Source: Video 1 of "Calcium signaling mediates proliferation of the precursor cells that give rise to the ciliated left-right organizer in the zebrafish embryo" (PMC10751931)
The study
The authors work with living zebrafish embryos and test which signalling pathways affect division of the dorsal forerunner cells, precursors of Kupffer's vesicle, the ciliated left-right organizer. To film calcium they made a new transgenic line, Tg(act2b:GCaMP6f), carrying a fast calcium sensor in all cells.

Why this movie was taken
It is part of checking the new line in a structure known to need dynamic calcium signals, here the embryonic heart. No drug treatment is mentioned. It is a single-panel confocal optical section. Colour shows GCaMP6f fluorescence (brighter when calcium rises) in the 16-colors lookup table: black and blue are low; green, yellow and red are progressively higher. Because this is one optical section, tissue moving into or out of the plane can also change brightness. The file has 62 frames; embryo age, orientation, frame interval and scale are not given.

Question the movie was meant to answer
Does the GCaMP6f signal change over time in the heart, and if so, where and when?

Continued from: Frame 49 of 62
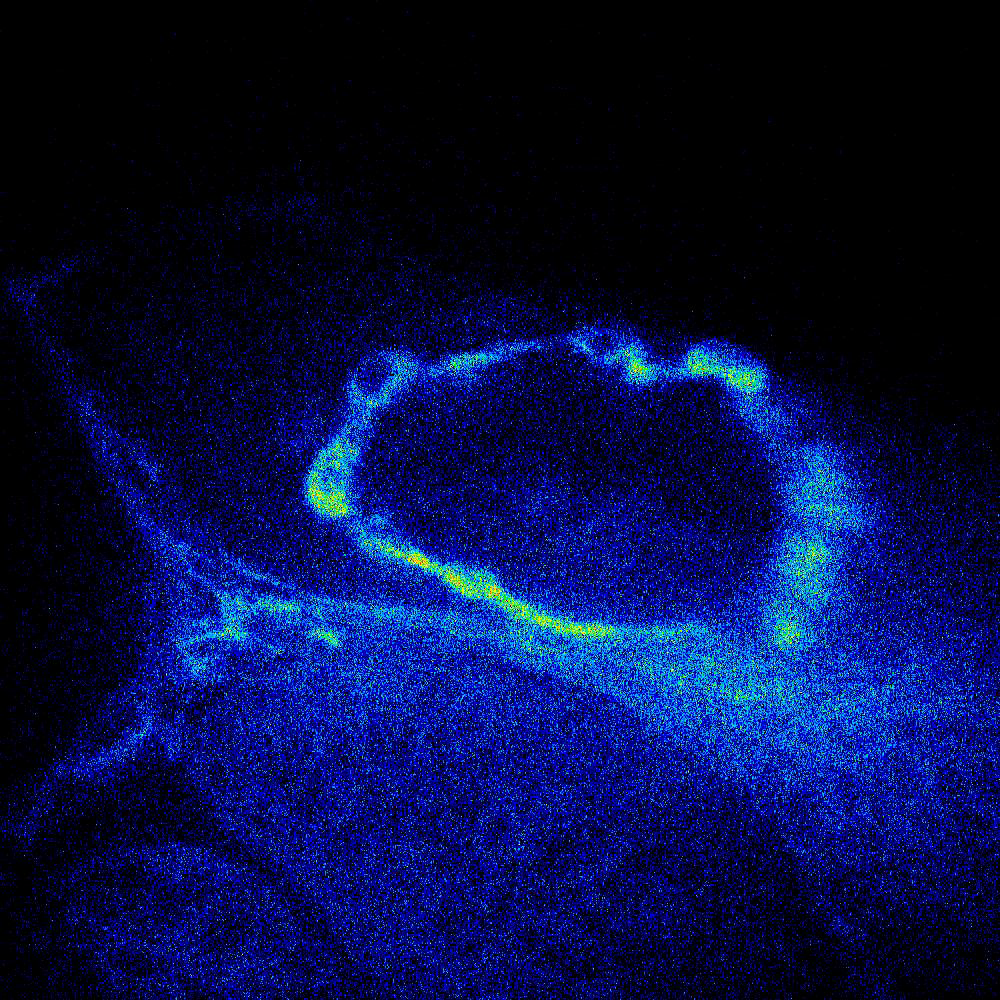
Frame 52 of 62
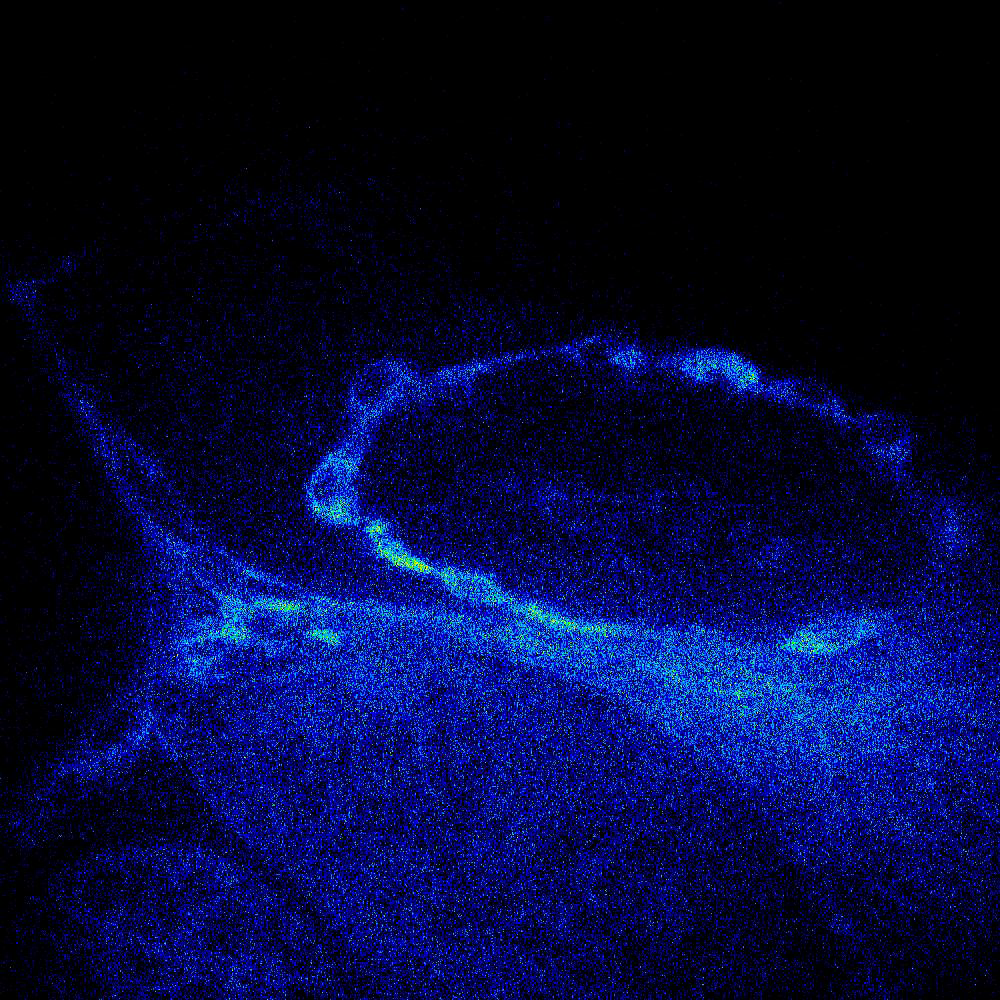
The chamber goes through its fourth refilling as calcium falls around the wall, so the relaxation sequence has now recurred in every beat. The far end moves outward quickly over the first two steps and then nearly stops, whereas GCaMP6f continues to fade. Force is probably lost early as calcium leaves troponin, while SERCA and the exchanger keep clearing the remainder; slow sensor release could lengthen that tail.

The wall beside the deeper tissue gives clean evidence, because it hardly moves yet dims, as do the near-end cells around their dark centres. The far wall becomes thin, blurred and broken, so its loss is exaggerated. Non-cardiac cells hold their signal.

The same outer-wall pair again fades later than its neighbours, which makes this a repeatable local difference rather than chance. Late activation could explain it, but the far wall also brightened late and dimmed sooner, so slower clearance remains possible, as does a thicker cut through these cells.

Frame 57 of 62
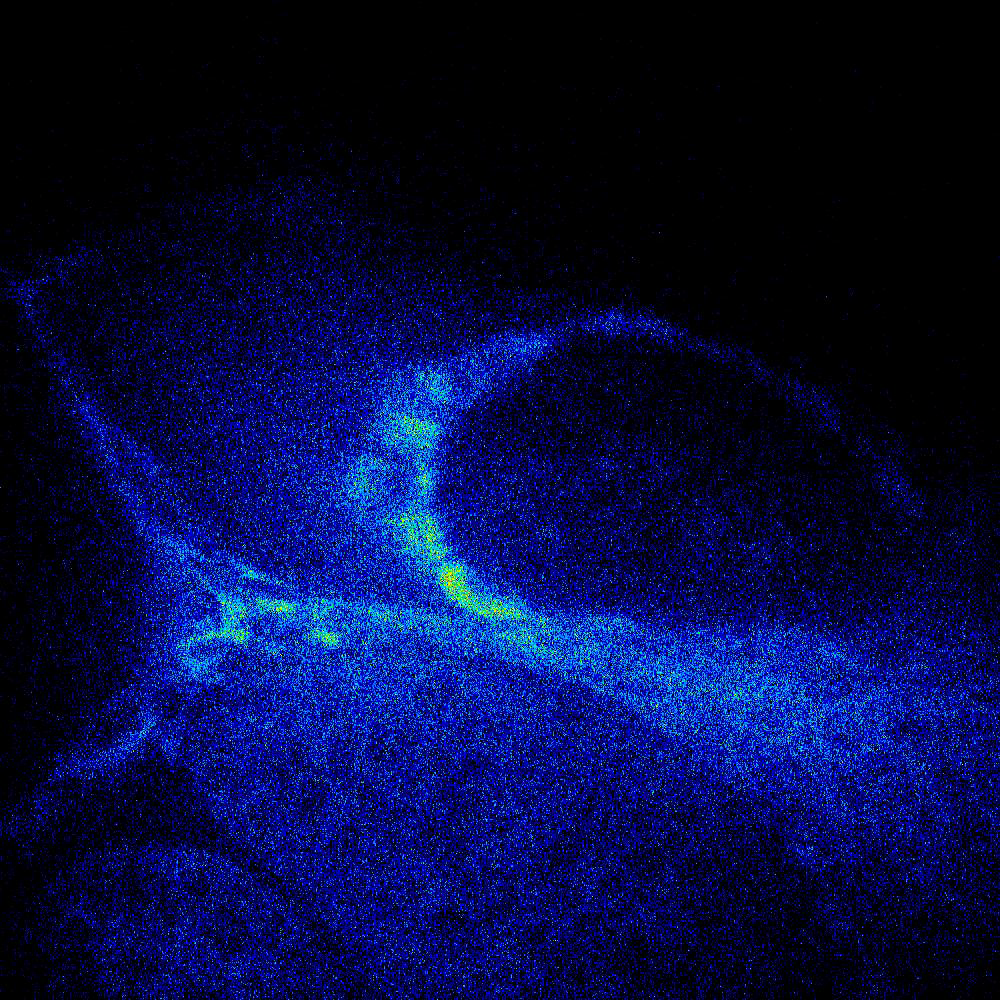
The chamber reaches the low point of its calcium cycle and starts a fifth beat at the near end, about twelve frames after the fourth, so the rhythm persists. The near-end cells first dim with little movement, around the same dark centres, and the late-fading outer-wall pair finally dims too, probably as SERCA and the exchanger finish clearing calcium. The patch at the far corner also disappears, but the focus changes there.

The near-end cells then merge into a smooth wall. GCaMP6f rises modestly, then steeply in one step as the wall thickens, moves inward and is brightest beside the deeper tissue. The haze outside grows before this steep step, as in the earlier beats, which suits an upstream chamber active out of focus, though early activity in this wall could also supply part of it. Haze also lifts the neighbouring non-cardiac cells by about a quarter, while tissue far from the heart barely changes, as expected of light spreading from the heart region rather than calcium signals in those cells.

The dim outer wall again bows outward, and what is probably the same pair shifts toward the near end. Contracting neighbours may be pulling passive muscle, but this begins before the steep rise, so upstream motion or tilt probably contributes.

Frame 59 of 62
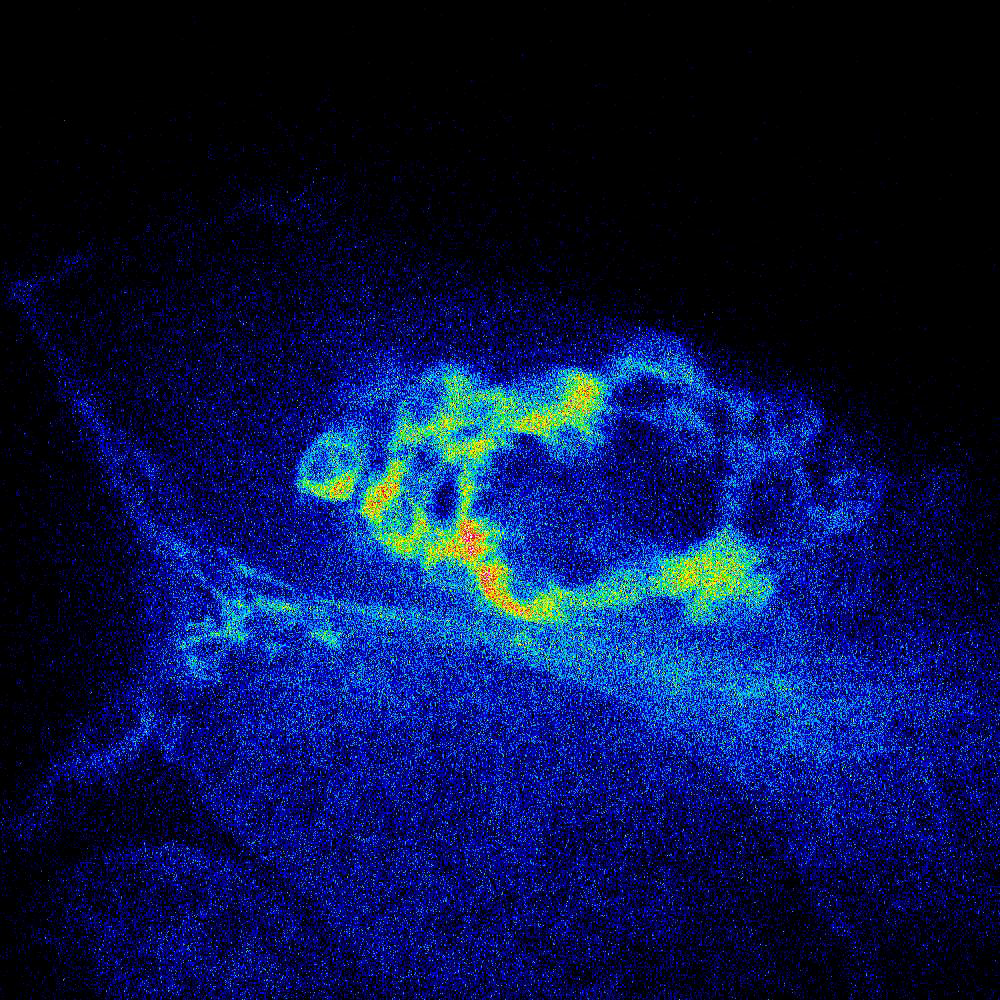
The fifth beat spreads along the chamber and shortens it, on schedule about twelve frames after the fourth. GCaMP6f first peaks in the compact near-end row while the far end stays open; one step later, it fills the wall beside the deeper tissue to the far corner, and the lumen shrinks sharply. Along the outer wall, high signal again stops at a cell cluster, with puckered, dim cells beyond. Five repeats of this lag suggest a fixed conduction route, set by gap-junction coupling or simply by a longer path around the outer side.

The dim far wall now shows dark spaces nearly as large as whole cells, so some I read as nuclei may be gaps between folded layers.

The haze outside the near end fades while this wall stays bright, so scatter from the wall cannot be its main source. That strengthens the idea of an upstream chamber active earlier, though it could also have moved away. The extra near-end loops again reflect motion. Non-cardiac cells beside the heart dim slightly with the haze.

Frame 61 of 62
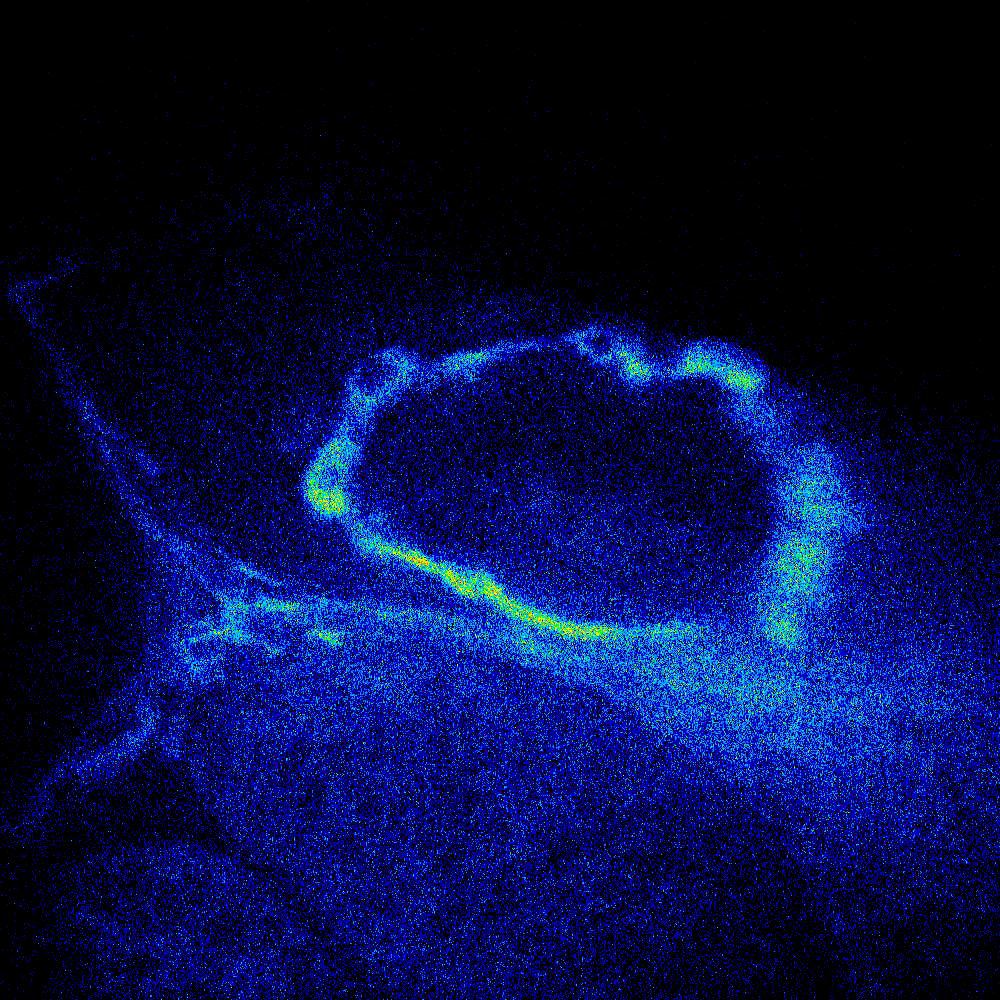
The fifth wave reaches the far wall and the chamber turns to relaxation, again with two phases side by side. In the first step, GCaMP6f rises in the puckered far-wall cells, most at the corner beside the deeper tissue, while it falls in the stretch just before that corner. Such opposite changes within one wall rule out bleaching. In the second step the far wall dims and moves outward, probably as SERCA and the exchanger lower calcium and cross-bridges detach. The stretch before the corner is now a sharper thin line yet still dim, so blur alone does not explain its loss.

The late-fading outer-wall pair holds its signal while most neighbours dim. The near-end loop fades almost in place, but the vanished fold may simply have opened or left the plane.

The fold disappears at the same stage as twelve frames ago, so the rhythm stays close to twelve frames per beat, fitting pacemaker-driven calcium waves in the heart wall.

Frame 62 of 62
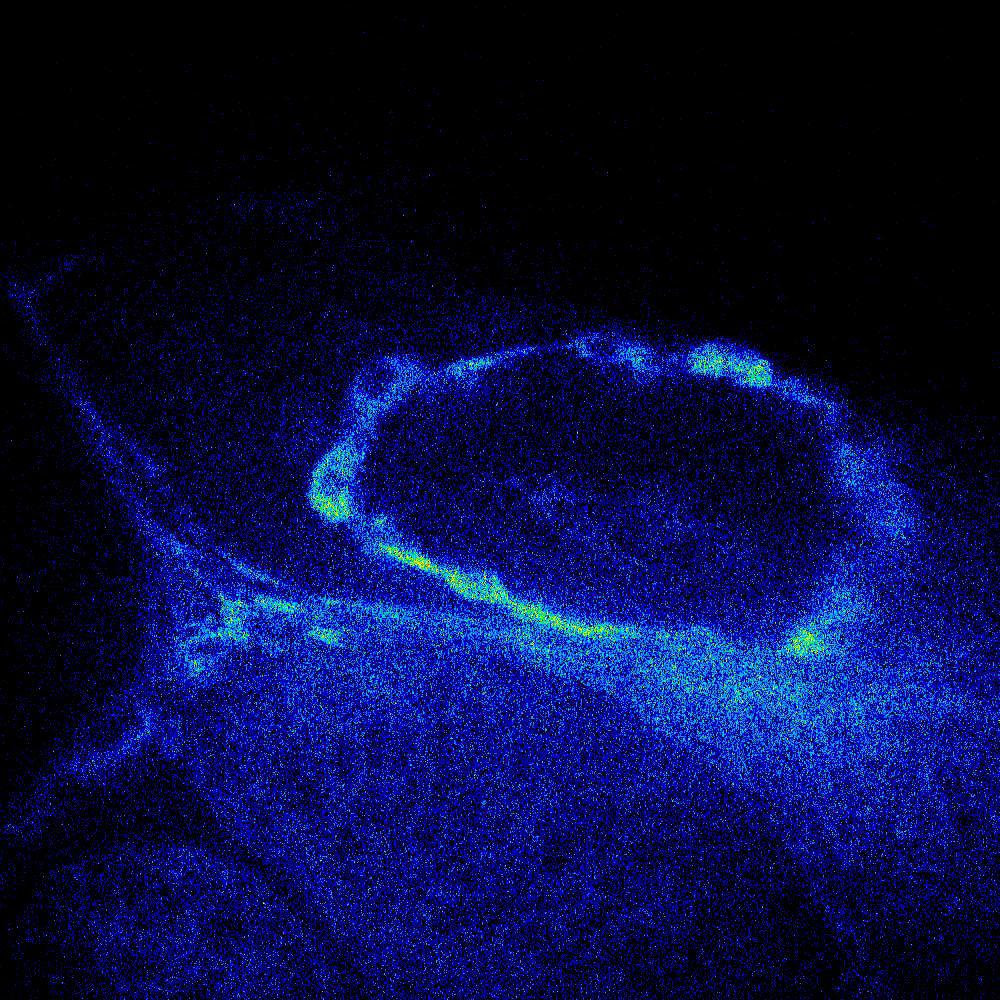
The chamber is refilling early in its fifth relaxation, and the movie ends before calcium reaches its low point. The far end moves outward strongly as GCaMP6f falls there, probably because SERCA and the exchanger are removing calcium, cross-bridges are detaching and incoming blood is stretching the wall. Blur and thinning exaggerate that loss. Firmer evidence comes from the near-end cells, which dim by roughly a fifth almost in place, while non-cardiac signal holds.

The late-fading outer-wall pair stays bright as the cluster next to it, toward the near end, dims, repeating that local difference. The corner beside the deeper tissue becomes more compact and brighter; unfolding or a plane shift could do this, so it is not clear new calcium entry.

Faint patches return to the same places in the lumen as in earlier relaxations, so they are probably wall or lining cells just outside the plane rather than flowing blood. Across five beats, the heart's signal rises from the near end to the far end about every twelve frames. The unknown frame interval prevents a heart rate. The chamber's identity is not proven, though the haze that precedes each beat favours a ventricle with the atrium upstream and out of focus.

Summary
The wall of one embryonic heart chamber carries repeated calcium waves coupled to contraction. Pacemaker excitation probably spreads through gap junctions, admits calcium through L-type channels and drives myofibril shortening; SERCA and the sodium-calcium exchanger then probably clear calcium so the wall relaxes. The movie opens partway through refilling, with GCaMP6f falling (frames 1–4). Five beats follow, about 11.9 frames apart. In each, a diffuse haze outside the near end rises first, and about 1.8 frames later GCaMP6f climbs steeply in the near-end wall (around frames 10, 22, 34, 46 and 57–58). The wave runs along the wall beside the deeper tissue and peaks in the outer and far walls one or two frames after the near-end peak (12, 24, 36, 48, 60), as the lumen shrinks. Signal then falls over roughly eight frames, continuing after most filling is over. The low comes first at the near end (about frames 7, 19, 31, 43 and 55) and about a frame or more later elsewhere. The last refilling is cut off at frame 62. Non-cardiac cells beside the heart brighten by about a quarter with each haze and return to the same level every time; tissue far from the heart barely changes.

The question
Yes. GCaMP6f changes rhythmically in the heart wall, rising at the near end first and the far end last, and falling during refilling. The movie answers this clearly for timing and order, but only partly for amplitude. Frames 18–20 (low), 35 (near end and deeper side high, far outer wall dim but resolved) and 49 (relaxing) show the cycle; 10–12 and 59–61 show the spread. The fast rise and slow fall fit the order in which the frames run. Cells that dim almost in place (1–4, 27–30, 49–52) argue against motion alone, and the unchanged low level of non-cardiac tissue over five beats argues against bleaching. Near-end peaks and far-wall losses are distorted by plane changes, and the haze adds glow to everything near it. Without a frame interval, calibration or drug test, rate, concentration and mechanism remain unknown.

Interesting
First, the haze leads the near-end wall by nearly the same delay in all five beats, is strongest outside the near end, and fades while that wall is still bright. The dim outer wall bows outward at the same time. An atrium contracting out of focus, then a pause, then this chamber would fit, making this the ventricle; in other zebrafish embryos activation crosses the atrium, slows at the atrioventricular canal and then crosses the ventricle [PMC2430899]. Confidence is moderate, because the upstream chamber is never resolved and tilt could also bow the wall. Chamber-specific reporters with fast light-sheet imaging would show it.

Second, the wall beside the deeper tissue activates before the outer wall in every beat. This could mean stronger coupling there or a shorter path. Whole-heart mapping in uncoupled embryonic zebrafish hearts found conduction speeds differing between inner and outer curvature, yet a wave that advances as a ring [PMC5747520], so an oblique single section could exaggerate the lag. I am fairly confident of the order, not of the cause; volumetric voltage and calcium imaging with contraction blocked, plus connexin staining, would test it.

Third, one pair of outer-wall cells fades later than its outer-wall neighbours in repeated relaxations (frames 40, 52, 61–62), though not later than the wall beside the deeper tissue. Slower clearance or late activation is possible, but a thicker cut could mimic it; confidence is moderate. A ratiometric sensor in arrested hearts, with SERCA inhibition, could separate these.

